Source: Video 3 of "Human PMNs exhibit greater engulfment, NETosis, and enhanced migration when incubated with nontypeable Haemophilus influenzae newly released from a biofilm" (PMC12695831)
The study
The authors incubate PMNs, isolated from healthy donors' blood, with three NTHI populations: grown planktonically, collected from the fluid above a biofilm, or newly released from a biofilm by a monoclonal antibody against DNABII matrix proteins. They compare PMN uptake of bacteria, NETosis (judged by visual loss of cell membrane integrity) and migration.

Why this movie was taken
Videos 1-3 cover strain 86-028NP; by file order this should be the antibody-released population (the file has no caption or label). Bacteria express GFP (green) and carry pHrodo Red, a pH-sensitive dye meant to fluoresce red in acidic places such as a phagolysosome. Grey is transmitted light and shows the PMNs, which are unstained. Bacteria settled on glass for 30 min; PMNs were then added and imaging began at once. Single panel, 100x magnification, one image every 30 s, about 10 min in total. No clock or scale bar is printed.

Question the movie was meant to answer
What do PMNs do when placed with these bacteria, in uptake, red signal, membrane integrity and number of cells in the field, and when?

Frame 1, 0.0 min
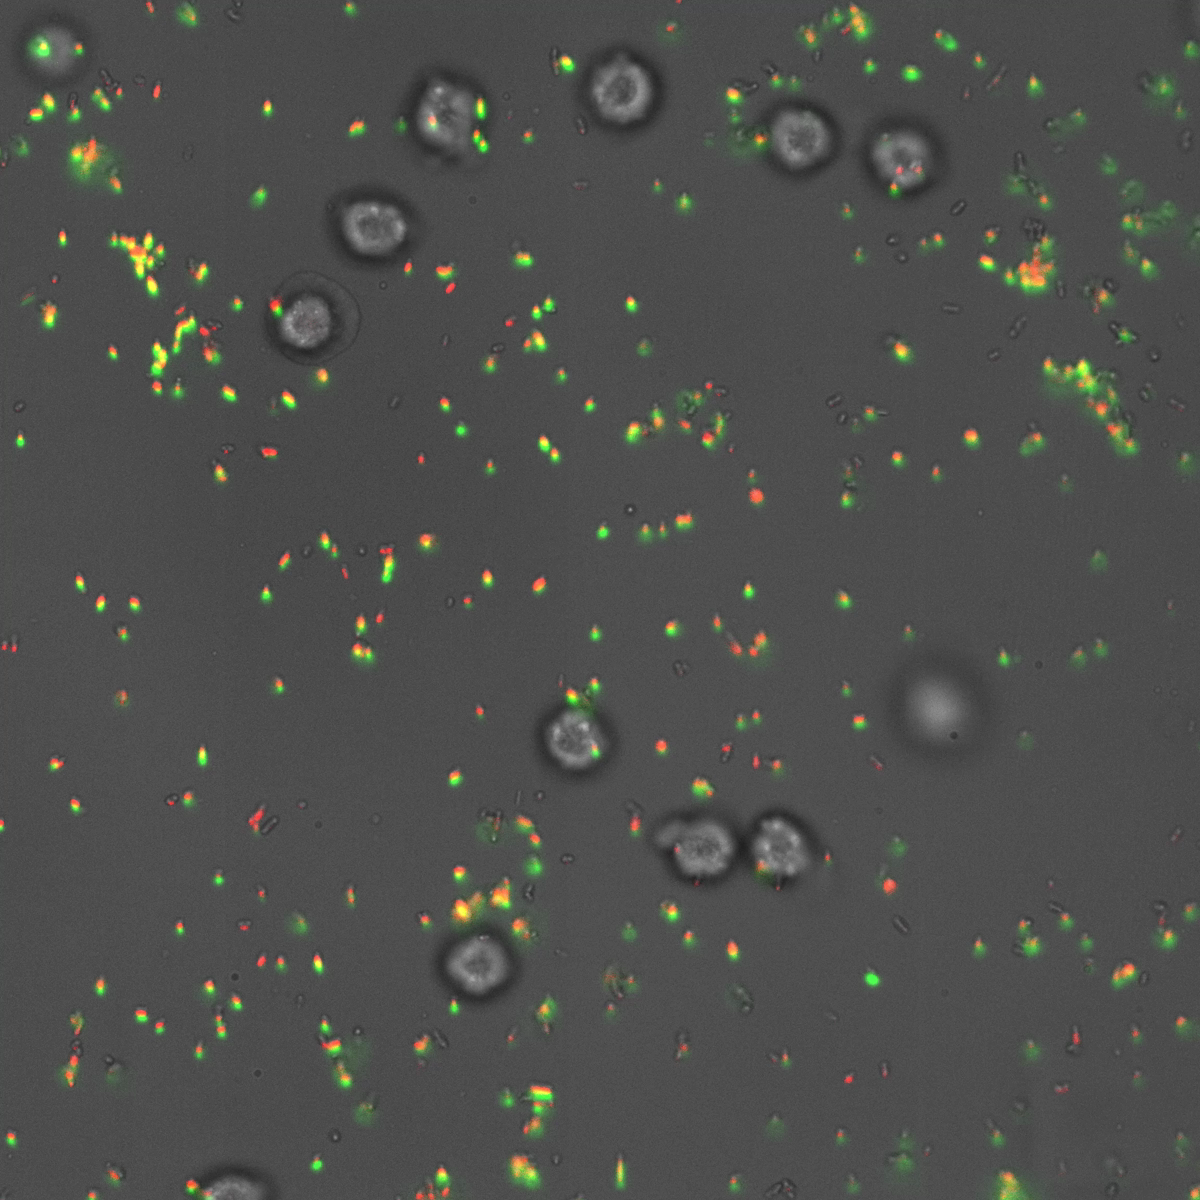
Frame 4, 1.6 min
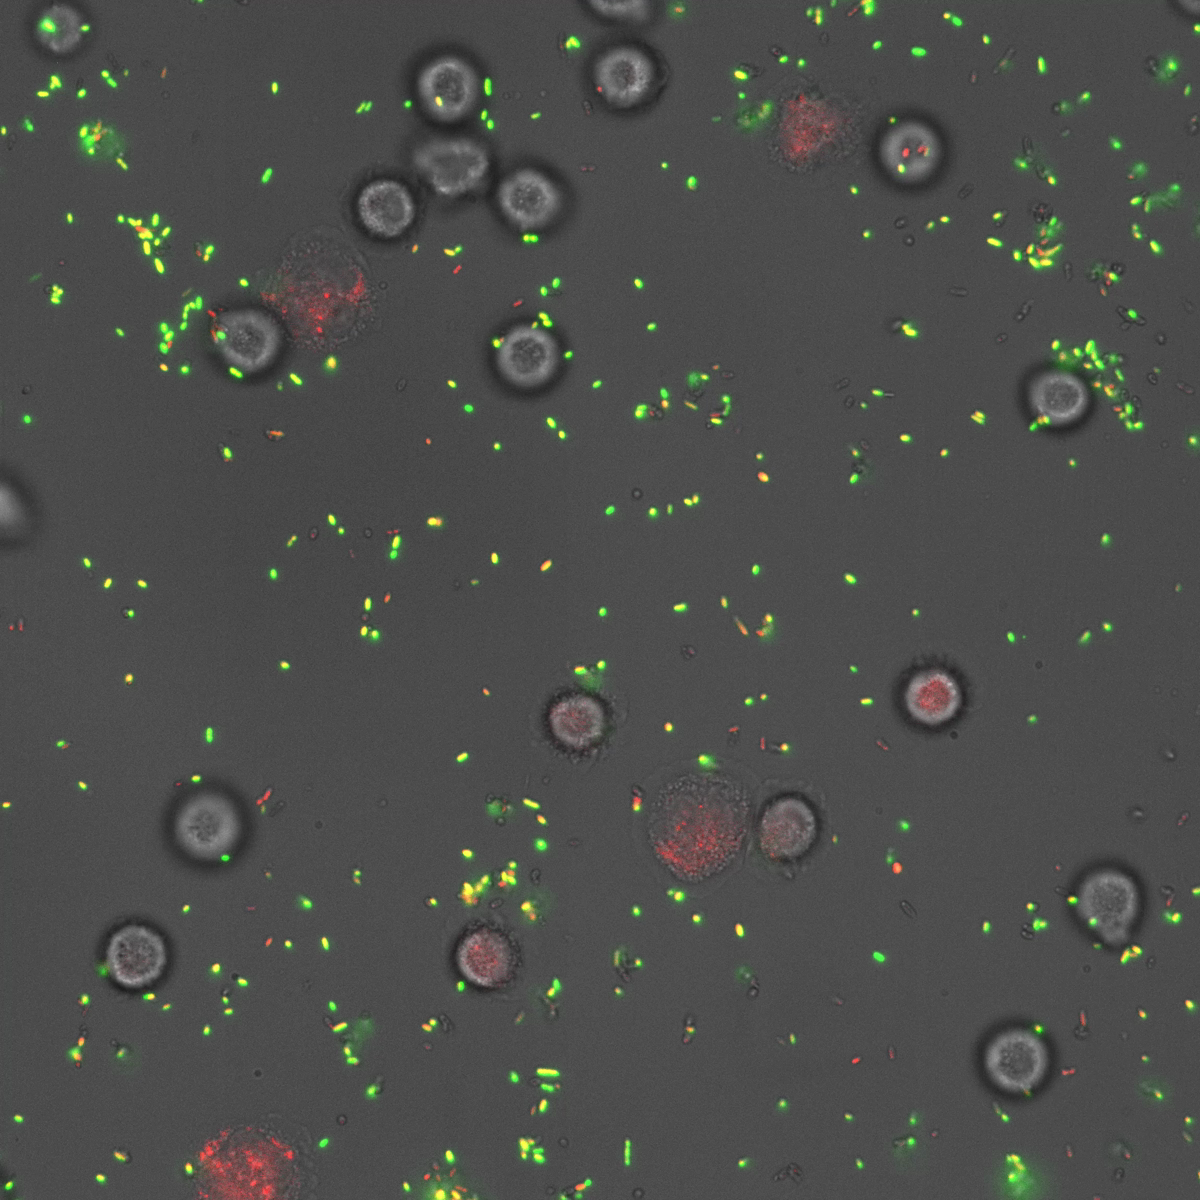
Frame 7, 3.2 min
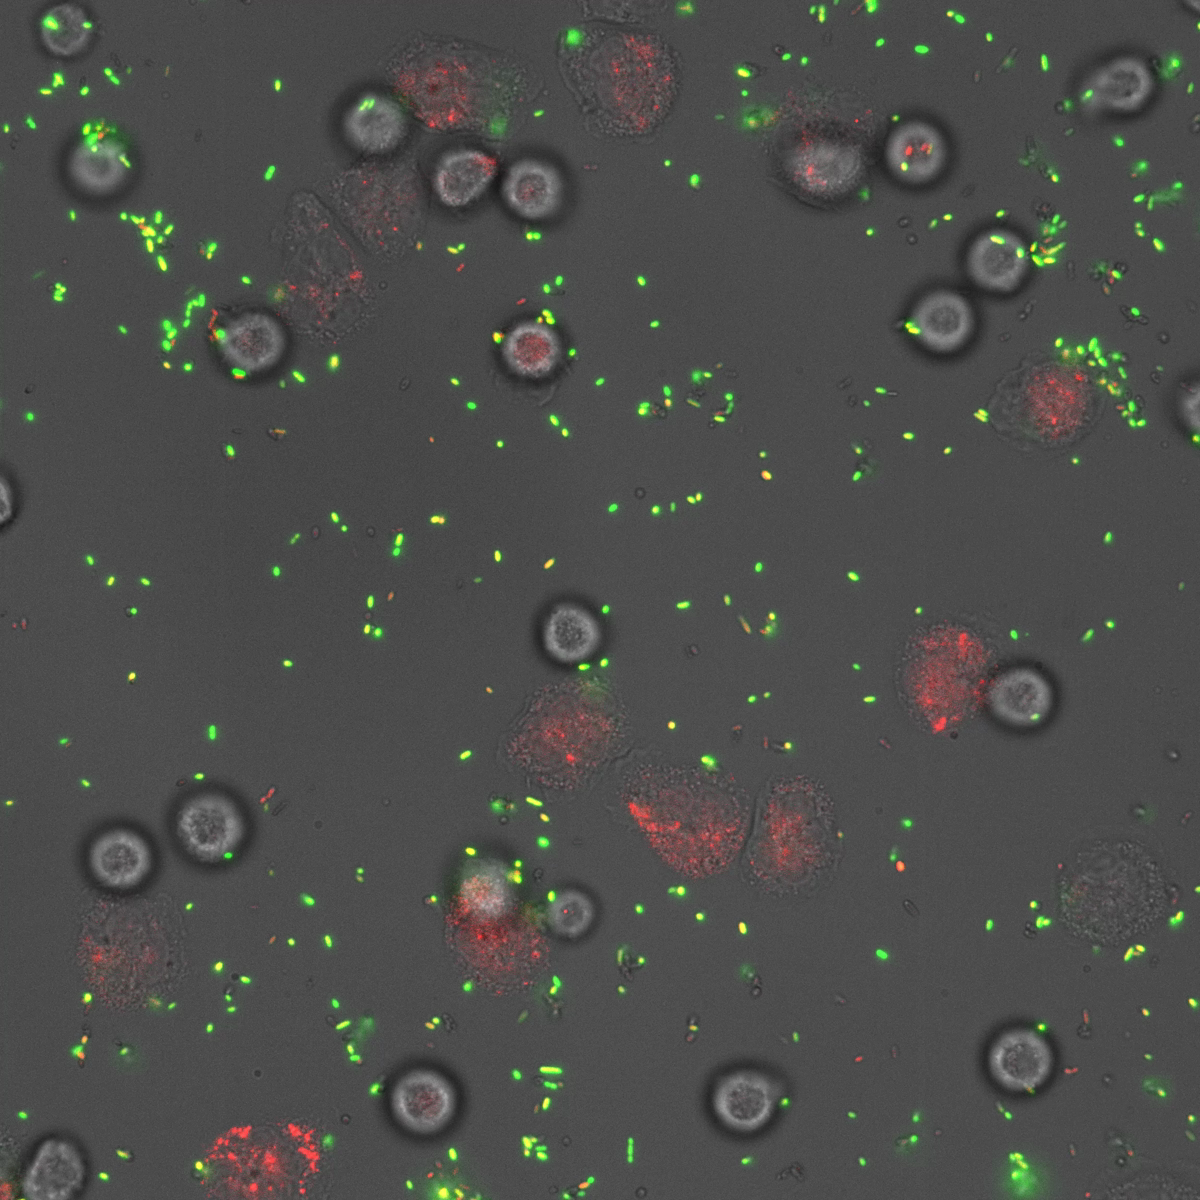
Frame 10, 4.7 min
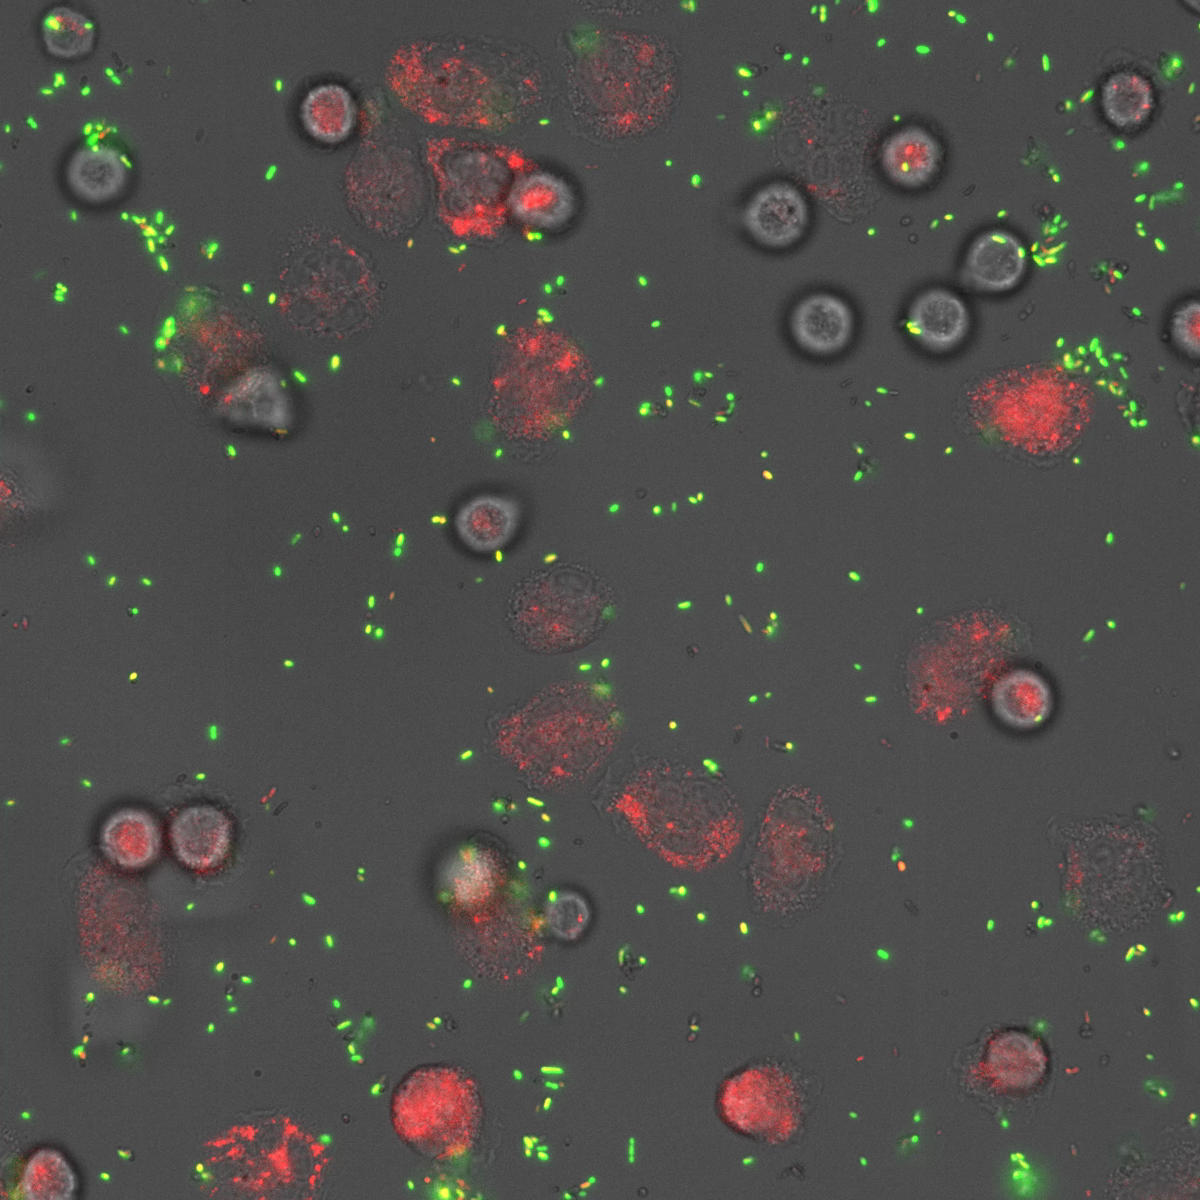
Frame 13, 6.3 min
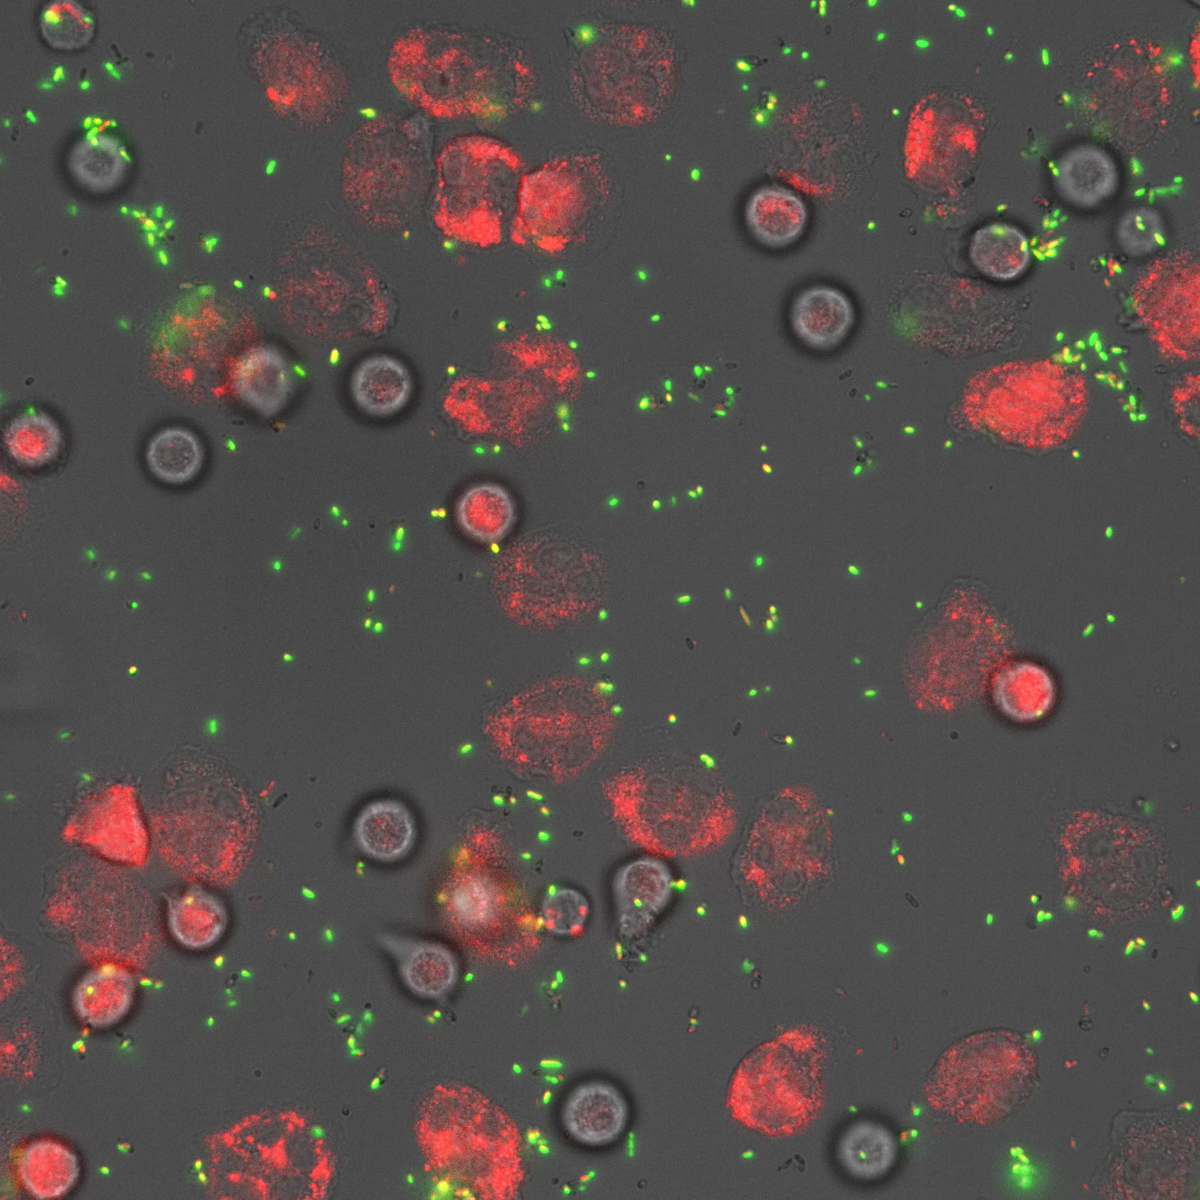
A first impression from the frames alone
Neutrophils rupture in a cell-by-cell wave that starts within 30 s and leaves about 46 ghosts by 10 min. Seen: round refractile cells become wide granular ghosts within one or two frames, one at a time, from 0.5 min to the end. About 14 cells remain round at the end. Known: classical NETosis usually takes hours, and NETs with live bacteria were reported at 10-60 min. Inference: this speed and the sudden swelling look more like membrane permeabilisation or osmotic failure than an ordered NET programme. Loss of membrane integrity alone could therefore overcount NETosis. A bacterial or released-matrix factor, hypotonic medium, contact with glass or light damage could all drive it.

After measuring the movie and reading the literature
Neutrophils also burst with ordinary planktonic bacteria
Neutrophils that settle in this movie swell abruptly into flat granular ghosts one by one within minutes, and most tracked neutrophils do the same in three control movies with ordinary planktonic bacteria (42 of 44), where no red signal comes first, so bursting alone does not show NET release and is not special to biofilm-released bacteria.

What cannot be tested comes first: no movie lacks bacteria or light, and none has a DNA or histone marker, so the cause of this bursting is open.

The bursting itself is real. In Video 3 a round refractile neutrophil loses contrast, often gains a clear rim, and within one or two 30-s frames is a wide granular ghost. Of 41 interior track ends inspected, 37-39 show this; 12-14 cells stay round. The reader's 46 is plausible with edge cells. It is not a wave: the hazard is flat over the movie, and low just after landing (3 of 118 cell-frames in the first three frames, then 28 of 150). That delay is specific to Video 3; in Videos 1, 4 and 9 some cells burst in their first frame.

The useful comparison is with planktonic bacteria, which the paper says cause NETosis in only a few cells for two strains. In Videos 1, 4 and 7, 19 of 20, 14 of 14 and 9 of 10 interior tracks end, and the ghosts are visible by eye. Released bacteria in Video 9 give 53 of 59. Red is at background when planktonic cells burst and appears later, in cells already open; in Video 3 red rises before rupture, strongly in late arrivals. Planktonic ghosts are nearly invisible in overlay, while Video 3's are bright red. Scoring by eye could therefore favour the red condition; that is inference.

Some measurements go against a simple 'all the same'. Video 9 loses cells about twice as fast per frame as planktonic Video 7 of the same strain, although Video 1 loses them faster than Video 3. Figs 1C and 3A show planktonic fields with many round cells at 10 min. So released bacteria may still alter the rate; what fails is the claim that rupture is rare without them in these movies.

The first reader was right that membrane loss alone cannot be scored as NETosis. Osmotic or alkaline residue (bacteria were held in 0.1 M bicarbonate, pH 8.4), glass, light and a factor shared by all NTHI remain possible. Light-induced NETs took 1-2 h elsewhere, and Fig. 3A has ghosts with little displayed fluorescence, but neither excludes light. Green bacteria at the cell did not predict lag in Video 3 (rho -0.10, n=30).

Limits: one movie per condition; Videos 2 and 6 decoded to two frames; Video 4 identified by matching Supplementary Fig. 1A. Rapid loss of integrity is already in the source as NETosis; its lack of specificity is what remains.

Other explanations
1. Bacterial factor shared by all NTHI populations: about 25%, untested. For: all fields contain NTHI. Against: no relation between lag and green bacteria at the cell in V3 (rho -0.10, n=30), though unlabelled bacteria are missed. 
2. Light damage: within the assay group, cannot be isolated. For: flat clock hazard with dependence on residence in V3. Against: light-induced NETs took 1-2 h (PMC6823194); Fig. 3A shows ghosts with almost no fluorescence displayed, but excitation may still have been on. True exposure counts are unknown because movies may be thinned. 
3. Hypotonic or alkaline residue, or glass contact: within the assay group, cannot be isolated. For: clear rim and sudden swelling. Against: no lag-arrival trend in V3. 
4. Ordered rapid NETosis: about 12%, untested. It is the authors' reading; no DNA or histone marker, and no threads seen in transmitted light, which would not show them well. 
5. Released bacteria add to the rate: about 25% as a modifier, about 8% as the sole cause. For: V9 faster than V7, and the paper's four repeats. Against: V1 faster than V3, and 42 of 44 planktonic tracks ended. 
6. Detection or focus artefact: under 2%; ghosts are visible by eye.

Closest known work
Nearest opened: PMC12695831 (source). Same rupture, called NETosis. Left as new: most cells also rupture in the planktonic Videos 1, 4, 7 (42 of 44 tracks), without prior red. 
PMC6823194 (opened in passages): blue and UVA light induce NETosis in human neutrophils; chromatin clouds after 1-2 h, not rupture in minutes. 
Abstract openings only, not opened: PMC10415356 (released NTHI are vulnerable, same laboratory); PMC5423591 (live imaging of NETosis inducers including bacteria, 3 h); PMC6138659 (chromatin swelling drives NET release); PMC10418979 (stages of NETosis); PMC4368769 (NTHI, oxidative stress and extracellular traps); PMC6404581 (rapid phagocyte lysis by a staphylococcal toxin); PMC9754625 (glycine, NINJ1 and membrane rupture). In 7 searches I found no paper measuring minute-scale neutrophil lysis with NTHI.

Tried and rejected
Wave: rejected in V3, flat clock hazard. A universal fixed delay: dropped, V1, V4 and V9 have early ends. 'Planktonic at least as fast in every movie': dropped, V7 is slower. Green contact and arrival time as predictors in V3: no correlation. Red as a necessary precursor: rejected by V1, V4, V7; in V3 red does precede rupture. Exposure-count test for light: not decisive, true exposure interval unknown. Ghosts were not counted automatically; rupture is loss of a round track plus inspection, with known fragments and false ends. Bacteria-free, dark and marker tests: not possible with these files.

